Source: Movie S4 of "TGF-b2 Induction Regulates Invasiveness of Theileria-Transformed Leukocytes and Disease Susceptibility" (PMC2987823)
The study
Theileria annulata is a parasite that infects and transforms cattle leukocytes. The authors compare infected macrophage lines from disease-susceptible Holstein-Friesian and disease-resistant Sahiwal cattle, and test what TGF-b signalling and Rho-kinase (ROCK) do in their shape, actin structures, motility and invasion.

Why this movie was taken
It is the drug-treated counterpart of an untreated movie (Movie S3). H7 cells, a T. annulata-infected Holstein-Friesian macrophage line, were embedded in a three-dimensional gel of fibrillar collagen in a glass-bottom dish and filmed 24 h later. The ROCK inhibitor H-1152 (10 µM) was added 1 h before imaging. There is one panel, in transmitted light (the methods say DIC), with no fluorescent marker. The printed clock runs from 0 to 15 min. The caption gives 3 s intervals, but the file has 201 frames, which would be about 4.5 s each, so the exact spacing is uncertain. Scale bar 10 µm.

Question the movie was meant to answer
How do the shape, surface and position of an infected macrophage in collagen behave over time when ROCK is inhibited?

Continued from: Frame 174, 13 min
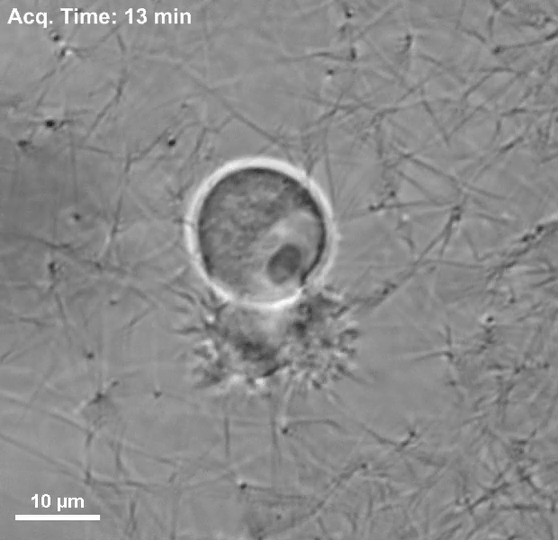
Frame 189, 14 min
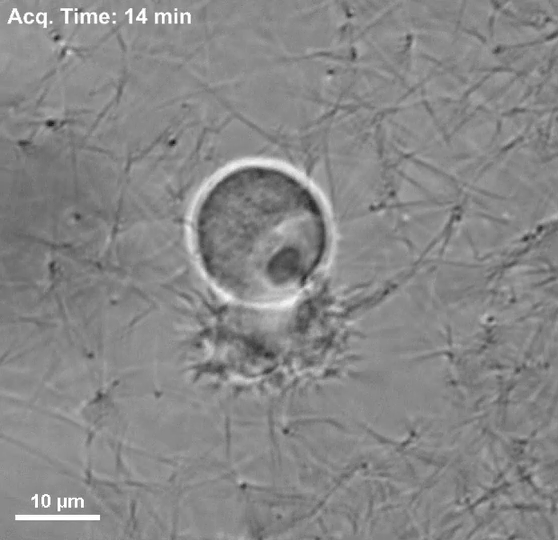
The macrophage divides the far edge of its fringe into a row of short, even spikes, again without moving its body. Over roughly the first half of the interval of about a minute, the mid-fringe ridge extends into a thin, curved rim. The rim then fades in part as small tips appear along it, leaving a shorter, paler remnant of the ridge in its usual place. This order fits actin-supported spikes emerging from a membrane fold, although the rim could instead have tilted out of focus.

On the bundle side, the knobbly mass near the notch resolves into sharper, outward-pointing spikes. One again meets or overlaps the near end of the thick fibril bundle. The bundle keeps its slight inward displacement of about 0.2 µm and gains no more, so this renewed contact brings no added pull. The mottled cover clears gradually from the pale zone, another reversal of folding. Inside, the clear region regains its curved border, consistent with tilt. The body remains round and bleb-free, so drug-treated protrusion stays fast but unproductive.

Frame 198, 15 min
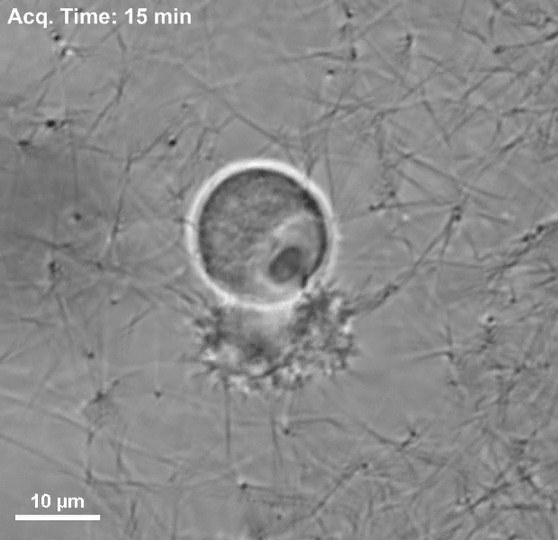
The macrophage draws in spikes on both flanks, leaving a more compact, knobbly fringe. For the first 10 to 15 seconds most tips stay pointed. They then shorten and blunt, and the flank farther from the fibril bundle loses about 1 to 1.5 µm of reach. Beside the notch, the spray becomes a frilled lobe, probably as actin bundles disassemble or membrane fills in between them, though tilt could blunt some tips. Unlike many earlier exchanges, this loss has no clear matching gain elsewhere.

The spike at the bundle's near end withdraws or leaves focus, and the nearest stretch of bundle swings 0.1 to 0.2 µm away from the cell body while its far node stays fixed. That small recoil suggests the spike had held the bundle under slight tension. The round, bleb-free body shifts only about 0.2 to 0.3 µm, within its earlier fluctuations.

Over 15 minutes, this drug-treated cell has kept its polarity and rapid protrusion but made no net advance. That fits protrusion with traction too weak to move the body; attributing it to ROCK inhibition requires the untreated comparison.

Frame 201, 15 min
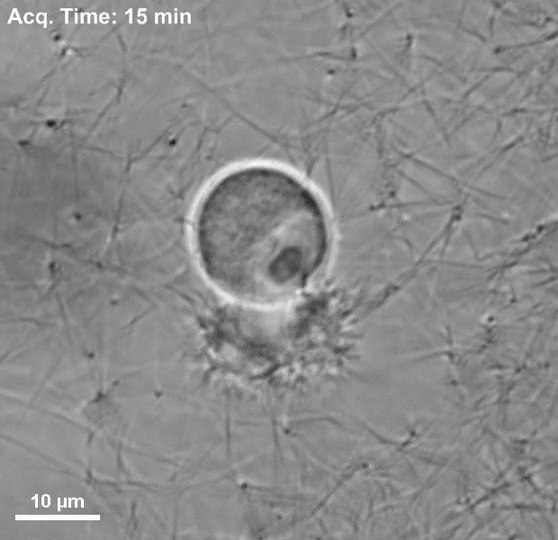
The macrophage re-extends spikes within the last 10 to 15 seconds, so its compact fringe was only another passing phase. On the flank facing the thick fibril bundle, the frilled lobe splits step by step into slender, outward-pointing tips, some reaching perhaps half a micrometre farther. Actin bundling at the lobe's edge could produce this, though tilt into focus may sharpen the tips. On the opposite flank the spikes also look finer, with little gain in reach. The dark patch at the edge of the pale zone spreads into an oblique band, probably a shifting fold.

Inside, the curved border of the clear region softens toward a straight line, again consistent with slight tilt. The body stays round, bleb-free and in place, and the bundle does not move further. The movie therefore ends with protrusion still cycling under the inhibitor, and the earlier unmatched loss was not a shutdown.

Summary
The infected macrophage sits in collagen with two unlike regions: a round, smooth body about 16 µm across and a single pole that keeps making spikes and folds. At 0 min the body, the fringe and the dark notch between them are already present, and they remain at 15 min. Within the fringe, spikes change within seconds: one slender process swept about 2.5 µm sideways and back near 3 min. Larger shapes last longer: a broad projection formed at about 5 min and was gone by 6 min, a finger near 8 min frayed soon after, and a frilled lobe arose and split between 10 and 11 min. A mid-fringe ridge, clear from about 8.5 min, changed length but persisted to the end. Gains on one side were mostly offset by losses on the other. The cell and gel drift together by about 1 µm, and the cell's movement through the gel stays below about 0.5 µm. Yet the cell does tug: the fibril bundle beside the fringe moved about 0.2 µm toward it shortly after 1 min, then fluctuated between about 0.1 and 0.4 µm while distant collagen stayed within about 0.05 µm. Actin assembly probably drives the protrusions; neither actin, myosin nor force was measured.

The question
With ROCK inhibited, this macrophage keeps a round body, shows no obvious bleb and holds its place in the collagen, yet continually remodels spikes and folds at one pole and pulls slightly on nearby fibrils. The untreated cell in Movie S3 instead forms rounded blebs again and again, changes shape and travels roughly 10 µm in the same time. The contrast fits later work on these cells: with H-1152 they still made massive but disorganized protrusions, and the nucleus failed to follow through pores [PMC3782453]. The movies answer the descriptive question clearly for one cell each. With no pre-drug period and one focal plane, more cells, or the same cell before and after the drug, are needed to attribute immobility and lack of blebs to ROCK inhibition.

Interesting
First, protrusion and weak pulling both survive the inhibitor, but the body does not follow. Some bundle shifts coincided with spikes meeting or leaving its near end, at about 9 and 15 min. I am fairly confident that the bundle moved, less so that the spikes pulled it, because a depth change could add to the shift. Residual myosin II or retraction of actin-rich tips could supply the force. Traction imaging in 3D, with and without blebbistatin, would separate these.

Second, folds and spikes appear to interconvert: the lobe became spikes near 11 min, and part of a rim gave way to tips near 14 min. Branched and bundled actin may exchange roles. Confidence is moderate, because tilt could mimic it. Fast volumetric actin imaging with Arp2/3 or formin inhibitors would help.

Third, a dark oval in a clear, curved-edged region stays beside the notch and active pole. It might be a nucleolus within the nucleus, a vacuole or parasite material. In polarized, migrating cells of this line the parasite lies between the host nucleus and the rear [PMC3782453], so a nucleus toward the active pole would fit, but confidence is low. DNA, nuclear-envelope and schizont-surface labels would identify it; scoring many cells would test the alignment.

